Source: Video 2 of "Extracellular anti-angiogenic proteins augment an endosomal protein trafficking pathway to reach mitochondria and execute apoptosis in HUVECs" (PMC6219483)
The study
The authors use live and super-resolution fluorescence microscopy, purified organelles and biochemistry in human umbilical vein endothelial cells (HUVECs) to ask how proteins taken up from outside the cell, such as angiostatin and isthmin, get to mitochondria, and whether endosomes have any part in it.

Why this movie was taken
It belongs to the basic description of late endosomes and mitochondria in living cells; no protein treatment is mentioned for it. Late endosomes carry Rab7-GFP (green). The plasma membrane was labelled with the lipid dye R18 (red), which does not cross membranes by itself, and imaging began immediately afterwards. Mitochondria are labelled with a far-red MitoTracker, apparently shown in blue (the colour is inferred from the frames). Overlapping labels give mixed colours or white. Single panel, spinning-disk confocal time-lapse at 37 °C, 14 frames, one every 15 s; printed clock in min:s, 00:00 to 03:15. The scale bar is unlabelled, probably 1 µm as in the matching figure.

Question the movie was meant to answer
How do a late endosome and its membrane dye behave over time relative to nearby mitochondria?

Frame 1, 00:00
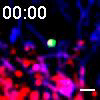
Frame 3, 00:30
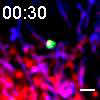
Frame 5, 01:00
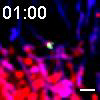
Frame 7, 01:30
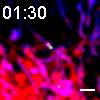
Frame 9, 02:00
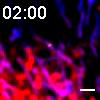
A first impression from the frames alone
The endosome loses Rab7 minutes before its R18 focus disappears, without leaving the mitochondrion. Seen: the Rab7 body stays docked for at least 2 min 15 s. It shrinks to a notched body at 01:00, a narrow body lying along the thread at 01:30 and a spot at 02:00 that still overlaps R18 and MitoTracker. The Rab7 and R18 signals are both gone by 02:30 while the mitochondrion stays visible. Established: Rab7 leaves membranes after GTP hydrolysis, and mitochondrial Fis1-TBC1D15 can drive this at contacts. Inference: the endosome may change identity at the contact, or flatten onto or merge with the mitochondrial surface, before it disappears. Departure out of plane and GFP bleaching remain possible for one endosome.

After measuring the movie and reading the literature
Docked endosome shrinks and vanishes beside a mitochondrion
In one endosome (1 of 1) sitting on a thin mitochondrion, the Rab7 tag and the membrane dye both disappear in the same 15-second step after about two minutes of dimming, so this movie does not show Rab7 leaving minutes before the membrane does.

The missing test comes first: there is no z-stack, no second endosome marker and no undocked Rab7 body in this movie, so the cause of the disappearance is untested. The count is one endosome.

The visible event is real. A Rab7-GFP endosome stays on a thin mitochondrial thread for 2 min 15 s, dims and narrows, lies along the thread at 01:30, and is absent from 02:30. The faint late spots are well above background.

The order in the title is not supported (0 of 1). On 2x2 blocks, because the file stores colour at half resolution, green, red and blue all still have a compact peak at 02:15 and are all at background or thread level at 02:30. Green falls faster than red between 01:15 and 02:00, a lag of about 30 s at most. Clipped green and a severalfold swing of R18 on distant mitochondria make that lag unsafe, and blue falls about as early as green.

The endosome's green steps follow the brightness of distant mitochondria (rho 0.88 over 9 steps, one of 7 uncorrected tests). In Video 3, where R18 is absent, 7 of 11 Rab7 bodies dropped below threshold within 14 frames, five of them when the whole field dimmed. So Rab7 spots disappear in this data set for optical reasons. I judge departure from the optical section most likely (about 60%).

Some measurements go against that. The field changes are much smaller than the endosome's at 6->7 and 9->10. When green doubles at 02:15, red falls and the field is flat, so simple shared focus movement does not explain it. The last step is not a stage jump. A one-way Rab7 loss, bleaching or dilution does not explain the rebound either. Merging remains possible (about 20%), but R18 on the thread does not rise when the focus vanishes.

The source paper shows this same endosome in Fig. 2e, with the Rab7 row shrinking to nothing, and reads it as lipid merging. It samples every 30 s, so the rebound is not displayed, and it does not say that Rab7 leaves first. Fig. 3 and Fig. 4 do not address one endosome's loss. TBC1D15/Fis1 papers concern contact release, which nothing here tests.

So the fading is in the source paper, the new ordering is not supported, and what remains is a caution about this single event. A fast z-stack with a second membrane marker would decide.

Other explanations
1. Merging into the mitochondrion with R18 dilution (authors' reading), about 20%. For: body stays on the thread and flattens; R18 ends up on the thread. Against: distant mitochondria gain and lose R18 alongside the thread; thread R18 does not step up when the focus vanishes (75-84 at frames 11-14); in the paper's in vitro assay mixing raises R18 by de-quenching (Fig. 4), and no local rise is seen here at the end.
2. Rab7 loss before membrane loss (reader's idea), about 8%. For: green/red ratio falls at frames 6-9, and red keeps falling slowly. Against: ratio recovers at frame 10, blue falls with green, foci end together (0 of 1 with R18 outlasting Rab7), clipping and field-wide R18 swing. Needed and missing: Rab7-GTP readout, TBC1D15/Fis1 loss, second endosome marker.
3. Breakup, tubulation or fusion with another R18-rich organelle, about 8%. For: two-part or tailed body at frames 7-8. Against: no green daughter seen.
4. GFP bleaching alone, about 4%. For: some Rab7 bodies in Video 3 dim over 14 frames, e.g. 33324->20163 and 9873->5917. Against: halving in one interval, rebounds, and those bodies lose about 40%, not all. Imaging dose may differ.
5. Bleed-through or codec only: rejected on 2x2 blocks, since red falls about 26% while green falls about 77% from frame 6 to 9; still a contributor at pixel scale.

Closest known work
Nearest opened: PMC6219483 (source, passages and figures). Same event; read there as merging and lipid dilution. Left as new: only the remark that both markers end together and that green rebounds at the omitted 02:15 frame.
PMC9437119 (passages read): Fis1 recruits TBC1D15 to drive Rab7 GTP hydrolysis and lysosome untethering; contact release, not a vesicle vanishing on a mitochondrion.
PMC7985376 (passages read): TBC1D15 and Rab7-GTP set contact duration in neurons; pull-downs and contact times, not marker loss on one vesicle.
PMC5847334 (abstract opening only, not opened): Rab5 moves from early endosomes to mitochondria under oxidative stress.
PMC5770787 (abstract opening only): Rab7 on mitochondrial membranes, controlled by TBC1D5/retromer.
PMC8076251 (abstract opening only): sterol transfer from endo-lysosomes to mitochondria at contacts.

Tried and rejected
Lateral drift: shifts of 0.2 px or less between frames. Duplicated frames: none, differences 10.8-16.0. Pure bleed-through: rejected. Pixel-level colour domains: not interpretable. Template-subtracted R and B integrals were noisy because nearby mitochondria move; they show R falling 1052->558 while G rises 268->532 at 9->10, against shared z motion. My first statement that no such disappearance occurs in Videos 1 and 3 was wrong: 8 of 15 thresholded bodies were lost within 14 frames, mostly small ones during a field-wide dimming. These tracks link nearest objects and can merge or switch.

